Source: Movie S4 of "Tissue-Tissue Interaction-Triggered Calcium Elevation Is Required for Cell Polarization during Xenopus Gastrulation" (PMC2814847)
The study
The authors place explants of Xenopus laevis embryonic tissue side by side in culture and film calcium inside the cells, to ask how contact between tissues relates to cell polarity.

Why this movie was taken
It tests isolated cells rather than a whole explant. Animal caps made to become chordamesoderm by nodal mRNA were dissociated in calcium- and magnesium-free medium, returned to normal Steinberg's solution, and a piece of ectoderm (normal animal cap) was placed beside the single cells. The isolated chordamesodermal cells, in the upper part of the frame, carry the calcium sensor G-CaMP (green in the cytoplasm, brighter when calcium rises) and membrane RFP (red). The ectodermal tissue, below the red line, is marked with membrane RFP. The matching figure gives one frame every 40 s; no clock or scale bar is visible in the frames supplied, and the scale is not given.

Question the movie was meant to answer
What does calcium do in single chordamesodermal cells before, during and after they touch ectodermal tissue?

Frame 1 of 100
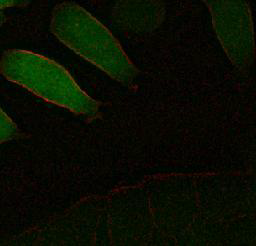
The isolated chordamesodermal cells are still apart from the ectoderm, so this frame gives the pre-contact state. Nodal turned these animal cap cells into prospective notochord. In the gastrula, such cells elongate, polarize and crawl between one another, narrowing and lengthening the body axis, while contacts with neighbouring tissues help set where they protrude. Dissociation removed those neighbours, so any response here should belong to the single cell and whatever it meets.

The cells are already polarized: two lie fully in view as elongated clubs, with a broad rear and a narrower end facing the ectoderm, where membrane RFP marks thin, ragged protrusions, probably lamellipodia or filopodia exploring the substrate. A wide cell-free gap remains. Across it, the ectodermal cells stay joined as a sheet with a continuous free edge and faint cell–cell borders.

G-CaMP brightens when calcium binds its calmodulin domain. Its signal is fairly even through each cell body, with no local hot spot, fading only in the thinner tip, where there is less cytoplasm. The left cell outshines its neighbours, but one frame cannot separate higher calcium from more sensor or better focus. The test is whether each cell's own signal changes once its protrusions touch ectoderm.

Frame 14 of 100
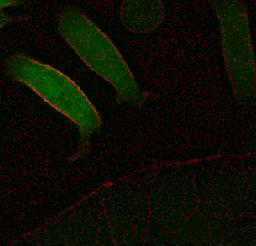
The chordamesodermal cells are still crawling without ectodermal contact, and the left cell is for now advancing mainly through one protrusion. Its narrow end first carried short, competing extensions. The one nearer the ectoderm then lengthened, thickened and filled with cytoplasm, while the opposite corner rounded off and the body bent to follow. This fits local actin assembly reinforced on one side, with weaker protrusions withdrawn, though actin is not labelled. The front gained more ground than the rear, so the cell became longer and slimmer.

The second cell also advanced but keeps splayed protrusions on both sides of its tip. The ectodermal edge moved toward them, probably by spreading, so the gap closes from both sides. A diffusible cue could guide the cells, but persistent crawling would look similar, and the cell at the left margin withdrew from view.

G-CaMP shows no clear transient in either main cell. Protrusion and turning therefore proceed without a detectable calcium rise, giving a quiet pre-contact baseline.

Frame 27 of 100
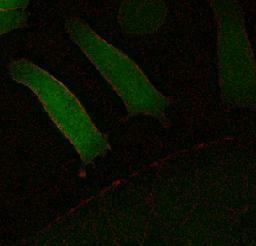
The left chordamesodermal cell is moving its body into the ground won by its leading protrusion, still without touching ectoderm. The narrow process first lengthened, then put out side branches, and only afterwards did cytoplasm fill it, turning the neck into a broad front with a thin process reaching toward the ectoderm. The front therefore stays able to fork rather than being fixed on one protrusion.

The second cell has reversed its taper, its front now wider than its rear. Its leading margin bows inward between two corner protrusions, as expected if adhesions hold the corners while cortical tension pulls the membrane between them. Both rears advance less than the fronts, so contraction and rear release probably lag behind protrusion.

The ectodermal edge advanced mainly opposite the second cell, so its spreading is uneven. G-CaMP shows no transient. The left cell's mean signal is about 5% lower than before, while its outline has grown and the signal summed over the cell is nearly unchanged; this looks like sensor spread through a thinner, wider cell rather than a fall in calcium. The pre-contact state remains quiet.

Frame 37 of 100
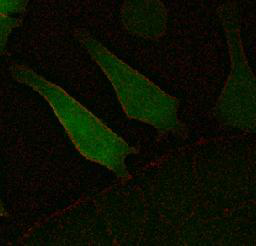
The left chordamesodermal cell now appears to make first contact with the ectoderm, using a new protrusion rather than the process that led at frame 27. That process shortened and vanished; a thin one then grew from the opposite front corner, and only at the end did the corner between them extend to the ectodermal edge. This looks like trial-and-error probing, in which protrusions that fail to gain firm adhesion are withdrawn.

The ectodermal margin opposite this cell barely moved, so the cell itself closed the gap. Its body shifted forward while the rear tip stayed nearly in place, stretching the back into a thin tail, probably because rear adhesions still hold while contraction drives cytoplasm forward. The rightmost cell tapered similarly and its broad front has reached or nearly reached the ectoderm. The second cell remains just short, its fine protrusions exploring the remaining gap.

G-CaMP shows no transient at apparent contact, but contact is too recent to exclude a delayed response.

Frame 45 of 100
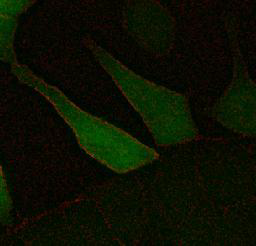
The left and second chordamesodermal cells are turning tip contact with the ectoderm into broad contact. The left cell's lower corner filled and rounded first, then its upper corner reached the ectodermal edge, and finally the notch between them bulged out, leaving a smooth front. The second cell touched slightly later and flattened against the margin, where membrane RFP traces a straight interface. Neither cell recoils, so repulsion does not dominate here. Adhesion, probably through cadherins, may widen the contact while protrusion is damped along it; the ragged fine processes are largely gone from both fronts.

The left cell's rear still barely moves, so its tail is drawn thinner. An upper-left neighbour has now met that tail, so its later behaviour need not reflect ectodermal contact alone.

G-CaMP shows no transient in either cell as the contacts widen; the small flickers occur in both cells and the ectoderm together, so they come from imaging. The front third of each cell brightens by several percent relative to its middle, gradually rather than as a flash, as expected when thick cytoplasm fills a flattening front. Touch therefore triggers no obvious immediate calcium rise, though a delayed one remains possible.

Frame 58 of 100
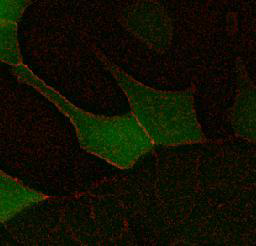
The left and second chordamesodermal cells are now joining each other while both stay beside the ectoderm. The left cell's pointed front corner blunted and met the second cell's lower flank, then the contact zippered upward into a straight interface marked by membrane RFP. Cadherin adhesion, which needs the restored extracellular calcium, probably drives this. Their free margins bow inward, consistent with cortical tension between anchored corners.

The left cell's ectoderm-facing front stopped advancing and later became concave, either because it drew back or because ectoderm pressed in; the smooth front seen earlier was therefore temporary. The second cell keeps its flat ectodermal interface, while its thinning rear shortens and a small corner spike persists on its free side. The cell at the left margin came farther into view and reached the ectodermal edge with a pointed tip.

G-CaMP still shows no transient in the pair; the left-margin cell brightens gradually as its thicker body enters, not as a flash on contact. From here, any rise in this pair could reflect ectodermal contact, their new mutual contact, or both.

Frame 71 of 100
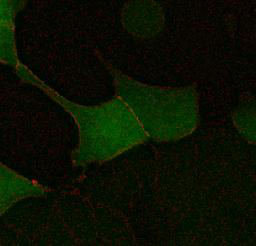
The left chordamesodermal cell is extending its contact along the ectodermal edge, so its halted front has become protrusive again. Its free corner first sent out thin, ragged processes across the remaining gap. The blunt tip beside them then met ectoderm, a second finger reached toward it, and cytoplasm finally filled most of the notch between. The concave front noted earlier was therefore temporary. Local actin assembly probably drove the processes, with new adhesion stabilizing those that touched. Its long tail stays anchored to the upper-left neighbour.

The junction between the two main cells lengthened rearward along the second cell's flank, showing that their adhesion is still growing. The second cell's outer corner, by contrast, lost its spike and rounded as protrusion there subsided. The upper and rightmost cells, neither touching this pair, also rounded, probably through weakened attachment or raised cortical tension.

G-CaMP shows no clear transient in either main cell, so contact growth and protrusive remodelling still proceed without a detectable calcium rise.

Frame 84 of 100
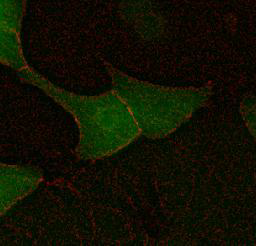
The second chordamesodermal cell is repolarizing along its free side, away from its junction with the left cell. Its outer corner first grew a small spike, then lengthened, and cytoplasm filled it into a tapered arm as the corner nearer the ectoderm drew in. The loss of protrusion at frame 71 was therefore temporary. Contacts with ectoderm and neighbour probably damp protrusion locally, leaving actin assembly to dominate the free corner, though spontaneous switching could look similar.

The junction between the pair persists but now bows into the second cell, suggesting unequal tension or pressure. The left cell's tail shortened and thickened as the upper-left neighbour moved closer, so tension along it has probably eased. Its ectoderm-facing corner stayed ragged but gained no further ground. The left-margin cell blunted and broadened its tip.

G-CaMP stays within about 3% of its previous mean level in both main cells, with no transient. Only the left-margin cell changes more: its signal falls by about a quarter and then recovers without overshooting, while membrane RFP appears inside its outline, so a shift of its surface through the imaging plane explains this better than calcium. Repolarization thus begins without a detectable calcium rise.

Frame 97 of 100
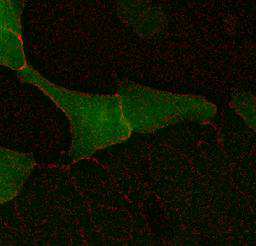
The second chordamesodermal cell is consolidating its new polarity along the ectodermal border. Its free arm blunted, put out a broad ragged front, then lengthened into a rounded lobe, while the fine spike at the opposite end withdrew. The cell became about 15% longer and 20% narrower, supporting the repolarization seen at frame 84: probably, actin assembly persists at the free end while contraction clears protrusion elsewhere. Most of the advance was over by frame 91; after that the lobe tip held its place while fine membrane processes reached out around it.

The ectodermal edge advanced into the gap between the left-margin cell, whose tip drew back and blunted, and the left cell. Membrane RFP now traces an ectodermal margin linking the two. An ectodermal cell also bulges against the left cell's front, making it concave; pushing by ectoderm and local retraction both remain possible. The junction between the pair shortened and kinked near the ectoderm, suggesting shifting tension.

G-CaMP shows no flash, but the second cell brightens slowly, by roughly a tenth, more than its frame-to-frame flicker; the upper-left cell brightens too, while the left cell's mean stays nearly level. The second cell's outline shrinks slightly meanwhile and its signal only returns to its pre-contact level, so thicker cytoplasm or focus could explain this; a small, slow calcium rise cannot be excluded.

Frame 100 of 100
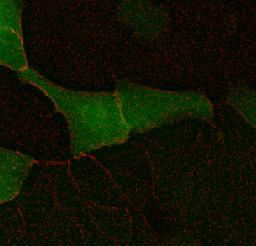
The chordamesodermal cells barely change in these last frames, so their contacts and polarity largely persist. The second cell's free lobe becomes blunter and pulls back slightly, in line with the stalled advance of the preceding frames, though such a brief interval cannot show lasting loss of polarity. The left cell keeps its tail anchored to the neighbour and a narrow foot on the ectoderm. Below it, membrane RFP still traces the ectodermal margin from the left-margin cell, probably held taut by cortical tension between those attachments.

G-CaMP shows no transient; small changes in brightness fall within flicker. In these few cells, then, ectodermal contact, mutual adhesion and repolarization occurred without a calcium flash. In the companion movie of chordamesodermal explants meeting ectoderm, the same sensor shows conspicuous flashes, usually brief enough to fill a single frame, so a sensor unable to report them is an unlikely explanation. Contact alone may be a weak trigger, perhaps needing stronger mechanical load or a tissue context, but flashes falling between frames, or rare ones missed in so few cells, could also explain the silence. Without calcium-blocked cells, or single cells kept from contact, the movie cannot show that calcium is unnecessary for polarity.

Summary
Nodal-induced chordamesodermal cells crawl and polarize as single cells, then redirect protrusion as they gain contacts. If movie frames are 40 s apart, as in the figure, the movie lasts about 66 min.

At the start, the cells are already elongated, with thin protrusions facing the ectoderm. By frame 27 (about 17 min), bodies fill the ground won by protrusions while rears lag, and the ectodermal edge also advances. The left cell appears to touch ectoderm at frame 37 (24 min). By frame 45 (29 min), it and the second cell have broad contacts, and an upper-left neighbour has met the left cell's tail. By frame 58 (38 min), the two main cells have joined along a membrane RFP-marked junction. By frame 84 (55 min), the second cell is extending its free side along the border; its lobe reaches nearly full length by about frame 91 (60 min), then stalls. Adhesion, actin assembly and cortical tension probably drive this; none was labelled.

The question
The movie answers this partly: no calcium flash is detectable in the two main cells before, during or after contact. Before contact (frames 1–36), the left cell's mean G-CaMP drifts down by about 10% while its outline grows and its summed signal stays nearly constant, as spreading would produce. During first and widening contact (frames 37–45), the means stay nearly level and the fronts brighten gradually relative to the middles as cytoplasm fills them. No single frame departs from the local trend by as much as 10% in whole-cell mean, and most flicker is shared by both cells and the ectoderm. Late on (frames 84–100), the second cell brightens slowly by about a tenth, only back to its starting level; cell thickness or focus could explain this.

The same sensor in explants meeting ectoderm (Movie S1) shows two- to eightfold flashes, mostly lasting one frame, across single cells or groups. Flashes of that size would be obvious here. So contact with ectoderm does not, in these few cells, evoke the kind of flash seen in tissue. Very brief, local or slow small rises remain possible, because the movie has no thickness-independent reference. Later contacts between chordamesodermal cells also confound the response. A ratiometric sensor, faster frames and more cells aligned to contact are needed.

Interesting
1. The main cells point and crawl toward ectoderm before touching it (frames 1–36). A diffusible attractant is possible, but persistence or initial placement could explain it; in earlier explant work ectoderm biased microtubule growth toward the boundary, and even an agarose gel could confer polarity, arguing against a required secreted cue [PMC2223072]. Confidence in the approach is high, in attraction low. Test: track many cells beside ectoderm, mesoderm or no tissue, with random starting orientations.

2. The second cell repolarizes away from its junction with the left cell (frames 74–91). This resembles contact inhibition of protrusion, although the two cells stay adherent; in neural crest, N-cadherin contacts lower Rac1 activity at the contact and favour protrusion at the free edge [PMC2913244]. Confidence in the repolarization is high, in its cause moderate to low, from one cell. Test: compare single and paired cells beside ectoderm, with a Rac activity sensor and cadherin knockdown.

3. Chordamesodermal cells spread along ectoderm without visibly entering it, while its margin bows against the left cell and later runs straight between two attachments (frames 84–100). The interface may be a tensile tissue boundary. Ephrin–Eph signalling drives cycles of attachment and detachment between Xenopus mesoderm and ectoderm [PMC3046958]; no full detachment of the main pair is seen here. Confidence is moderate for the boundary, low for the mechanism. Test: cut the margin by laser and measure recoil, image myosin, and block Eph signalling.

